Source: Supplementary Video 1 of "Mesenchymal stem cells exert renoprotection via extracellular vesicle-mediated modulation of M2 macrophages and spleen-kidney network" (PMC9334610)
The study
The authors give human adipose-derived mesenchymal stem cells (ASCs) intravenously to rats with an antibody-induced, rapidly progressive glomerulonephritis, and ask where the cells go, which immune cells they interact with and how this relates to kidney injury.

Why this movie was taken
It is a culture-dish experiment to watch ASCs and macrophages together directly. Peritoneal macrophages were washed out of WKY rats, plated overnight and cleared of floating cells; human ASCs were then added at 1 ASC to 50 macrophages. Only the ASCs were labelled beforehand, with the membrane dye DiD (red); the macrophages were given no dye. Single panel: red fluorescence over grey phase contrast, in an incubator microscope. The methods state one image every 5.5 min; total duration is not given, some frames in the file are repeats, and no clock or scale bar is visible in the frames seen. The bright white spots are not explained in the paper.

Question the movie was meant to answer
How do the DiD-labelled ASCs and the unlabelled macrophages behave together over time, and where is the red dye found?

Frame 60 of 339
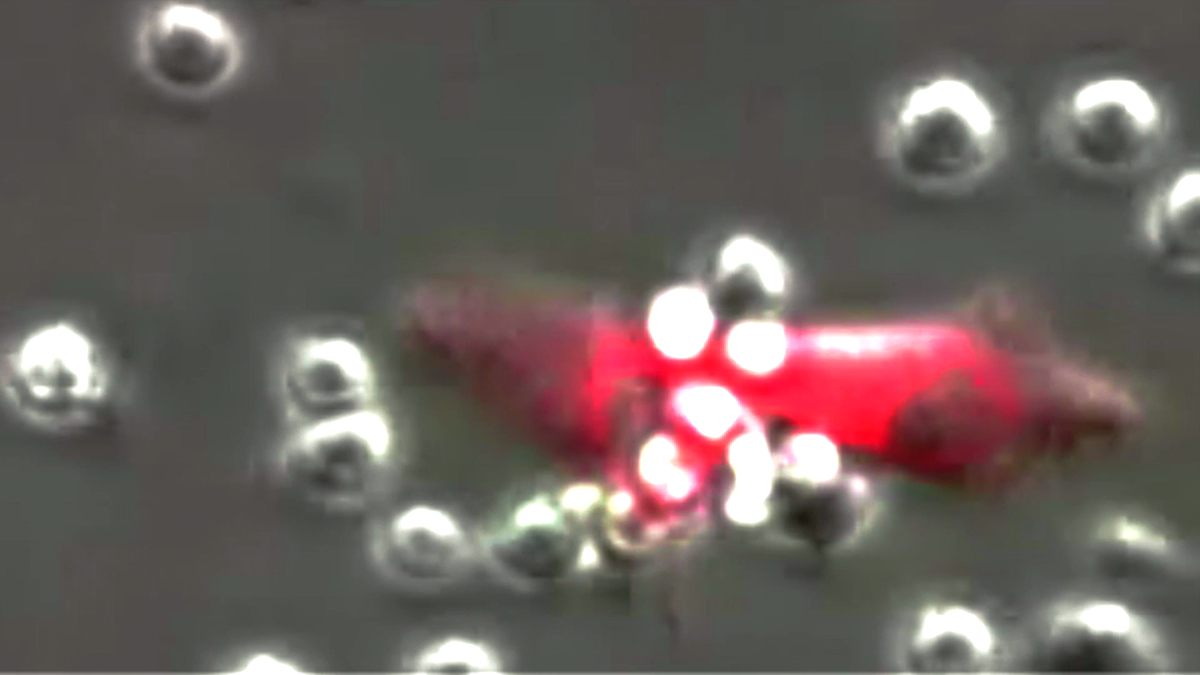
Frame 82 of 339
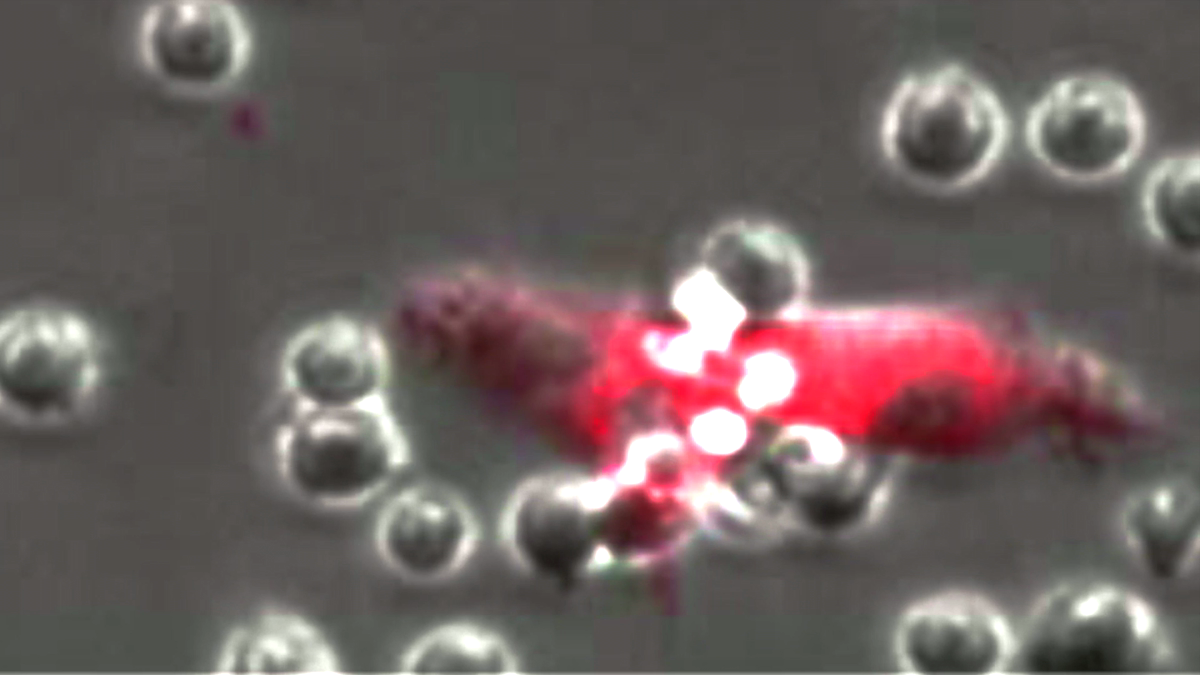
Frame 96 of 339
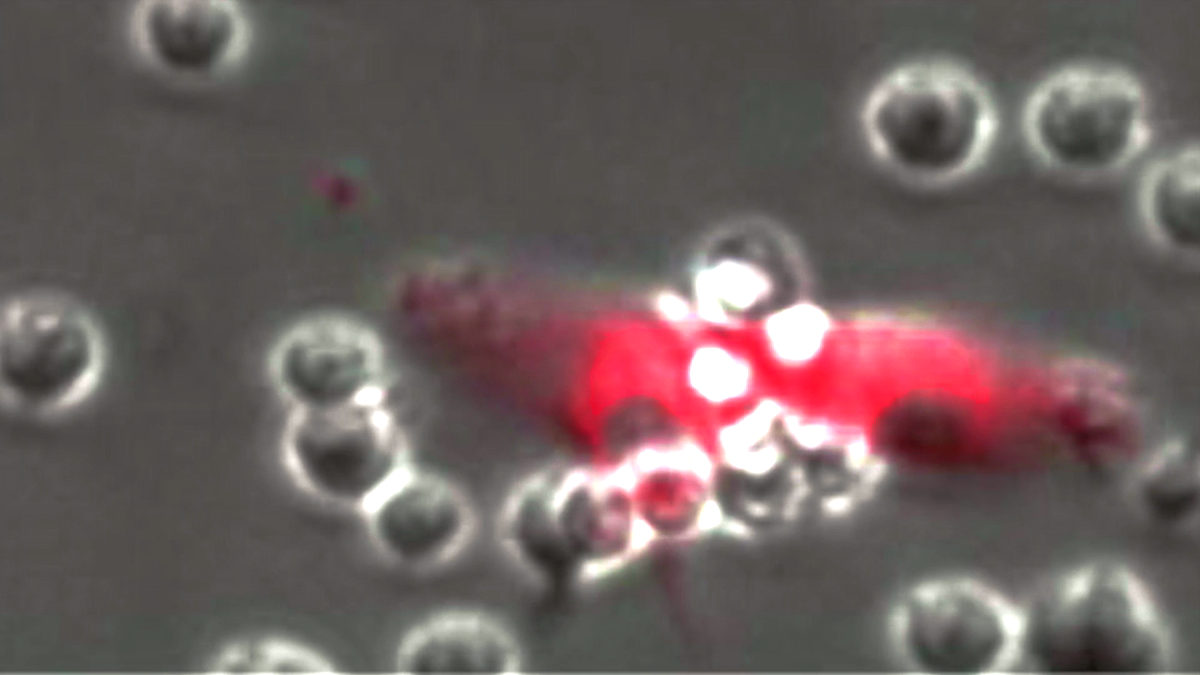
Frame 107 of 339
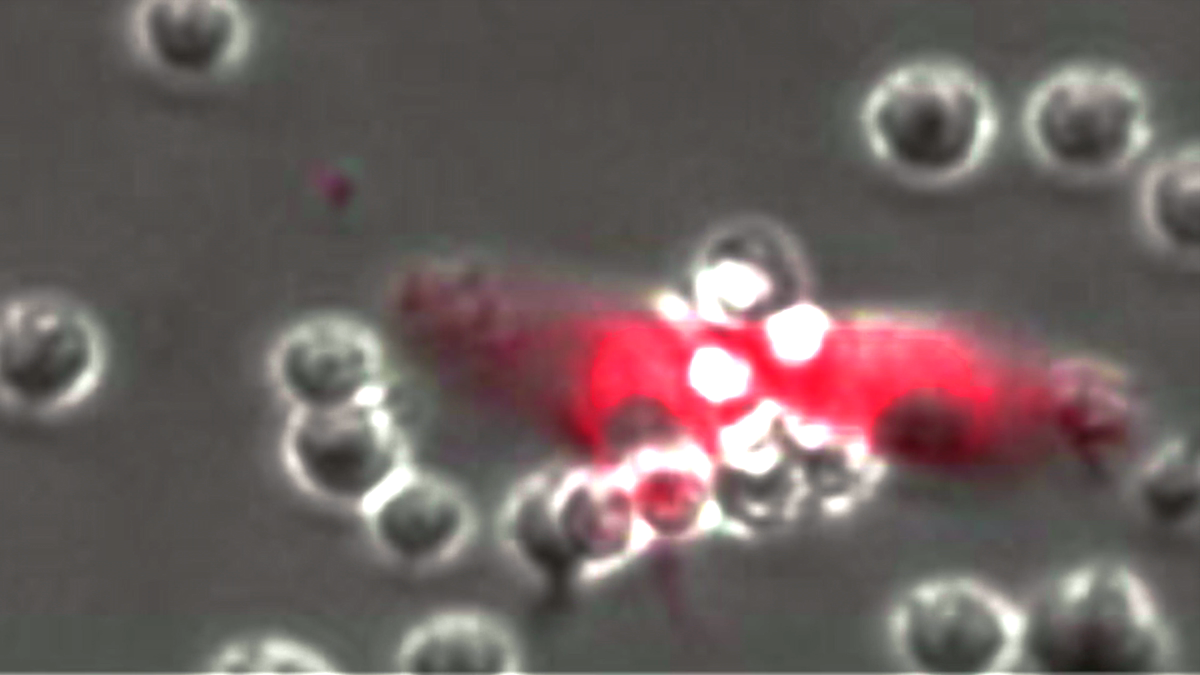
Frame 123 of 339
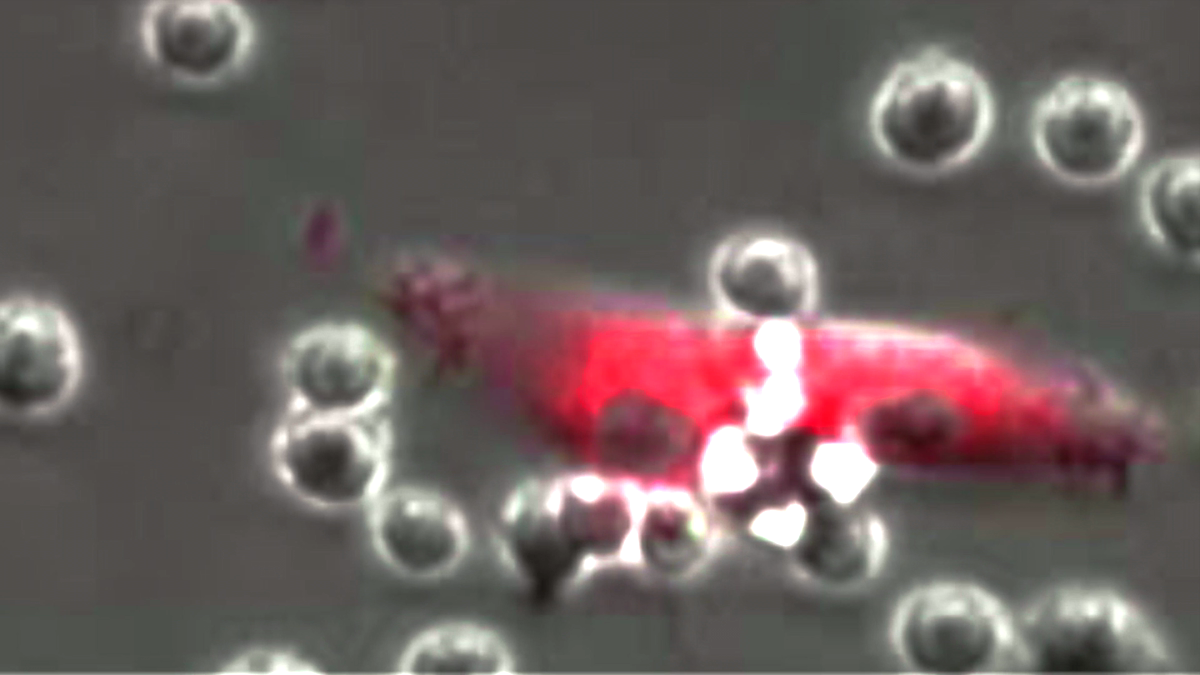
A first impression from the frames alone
The 'free' DiD particle stays near the ASC tip, and the tip later points at it: possible tethered or deposited membrane. Seen: a faint unlabelled-looking speck is present near this place at frames 49-58. A clearly DiD-positive particle is there by frame 68. It then shifts from image to image but stays within roughly one to two macrophage widths of the ASC's end through frame 227, about 15 distinct images. At frame 183 the ASC's end is drawn into a narrow point curved directly at the particle. Established: a micrometre-sized object free in medium would usually drift out of reach or focus between images 5.5 min apart. Migrating cells can leave membrane on retraction fibres, including migrasomes. Inference: the particle may be held on an unseen DiD-poor thread or stuck to the substrate, making it an ASC-made membrane deposit that a passing cell could collect. My notes mostly called this drift, and the confined position argues against simple drift.

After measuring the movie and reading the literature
Red particle settles near a stem cell's end
One dye-labelled particle of roughly 2 micrometres first wanders up to 26 micrometres from one end of a stem cell and then stays 7-11 micrometres from it for eight images, but no thread is seen and one track cannot tell a loose tether from chance.

No test available here can show a thread, the particle's identity or its origin: there is no dye-only well, no marker, and images are 5.5 minutes apart. What follows is one particle beside one cell, in one compressed movie.

Seen: a red particle about 2.5 um wide, blur included, appears in 14 of 14 images, about 72 minutes, with steady brightness. The grey speck before it carries no red and cannot be linked to it. The particle is not stuck to the dish: it steps 0.3-14 um (RMS 7.9) against about 0.9 um of registration jitter.

Its behaviour has two parts. In the first five images it roams 11-26 um from the stem cell's end, without coupling (r=-0.13). In the next eight it stays 7-11 um away (mean 9.0, SD 1.2). Random walks that stay in frame and off the cell rarely give any eight-image stretch this steady or this near (P=0.006-0.015). In those eight images its steps follow the end's steps (r=0.57, P=0.02), but I chose that split after seeing the data, two steps carry most of it (r=0.28 without them), and after scanning all windows P is 0.09. Over the whole track r is 0.24, P=0.12-0.13. I therefore withdraw my earlier statement that the particle drifts off after the pointed-tip image; its distance barely changes.

Against a tether: no thread was recognised, although a fine one would be missed, and the early excursion looks free. Against a purely free particle: the late stretch and a flattening MSD. Physics does not help much, because a free 2 um sphere would move at most about 21 um between images. I put a free or loosely trapped particle at about 0.55 and a slack or late tether at about 0.33. Both are inferences. A fixed deposit is ruled out by the steps.

The paper already marks this particle in Fig. 7f and says the movie captures 'the exact moment' of vesicle release. The full movie shows the particle already separate from the cell in ten images, about 55 minutes, before the still that looks like release. Separation is seen at this resolution; an invisible connection is not excluded. In the images from 24 to 71 the cell edge was never closer than about 15 um to the place of first red sighting.

The nearest opened paper, PMC11067256, shows 0.5-3 um migrasomes on retraction fibres of adipose stem cells. A tethered vesicle here would be a new case of that. What remains new is a caution about one still and one suggestive, unreplicated track.

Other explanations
1. Slack or late-acquired tether to the ASC (retraction fibre, thin protrusion), about 0.33. For: the 8-image stretch at 7-11 um, tip-frame variance half the dish-frame variance, late r=0.57, pointed tip in 1 image. Against: no thread recognised, early 26 um excursion uncoupled, late coupling rests on two steps and is P=0.09 after scanning. An always-tight tether (2 um wobble, expected r 0.28-0.76 over the whole track) is disfavoured by r=0.24; a 5 um wobble tether (-0.10 to 0.57) is not.
2. Several particles in turn, about 0.07. For: large jumps, 5.5 min gaps. Against: exactly one, similar brightness, in 14 of 14 images.
3. Fixed substrate deposit, under 0.03: steps 7.9 um RMS against 0.9 um jitter.
4. Artefact, under 0.02: signal far above noise and has its own phase image; only the blocky colour fringe is compression.
Dye aggregate or cell debris versus true ASC vesicle is a separate question of identity, undecidable without a dye-only control.

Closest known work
PMC9334610 (source, opened in passages): same particle, read as a released EV; no tracking or tether test.
PMC11067256 (opened in passages), nearest known: adipose-derived stem cells make 0.5-3 um migrasomes on retraction fibres, with time-lapse. Same cell type and size class; differs by visible fibres and TSPAN4.
PMC9926842 (opened in passages): human bone-marrow MSC migrasomes up to 3 um, becoming cell-free as fibres break down; no macrophages here.
PMC10401184 (opened in passages): BM-MSC migrasomes act on lung macrophages; no such tracking.
PMC5699187, PMC12087298 (abstracts only): lipophilic dyes can mark non-vesicle particles.
PMC12528690 (abstract only): substrate-bound vesicles at sites of cell death.
Left as new: only the track of one published particle, showing it was separate before the 'release' still and stayed 7-11 um from the end in 8 images.

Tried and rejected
My first version's statement that the particle leaves the tip after frame 191, and its flat 'uncoupled' verdict, were withdrawn after checks. Its dish-versus-tip variance (46 vs 51 um2) included a wrong tip in the last image; without it 46 vs 49 for 13 images and 49 vs 25 for the last 8. Its argument that the end was only advancing is softened: the end's left edge is at x=443, 396, 404, 405, 386 in images 24-71, so mainly outward with a small setback. In images 24-71 the ASC edge stays 15-21 um from the place where red is first seen; what happened before the movie is unknown. Template registration drifted with phase appearance. Macrophage dye: at 228-239 the newly red macrophage holds about 106k units against 20-43k for the particle, which may mean extra dye, but focus changes there and ASC red rises 12%; a lead only.

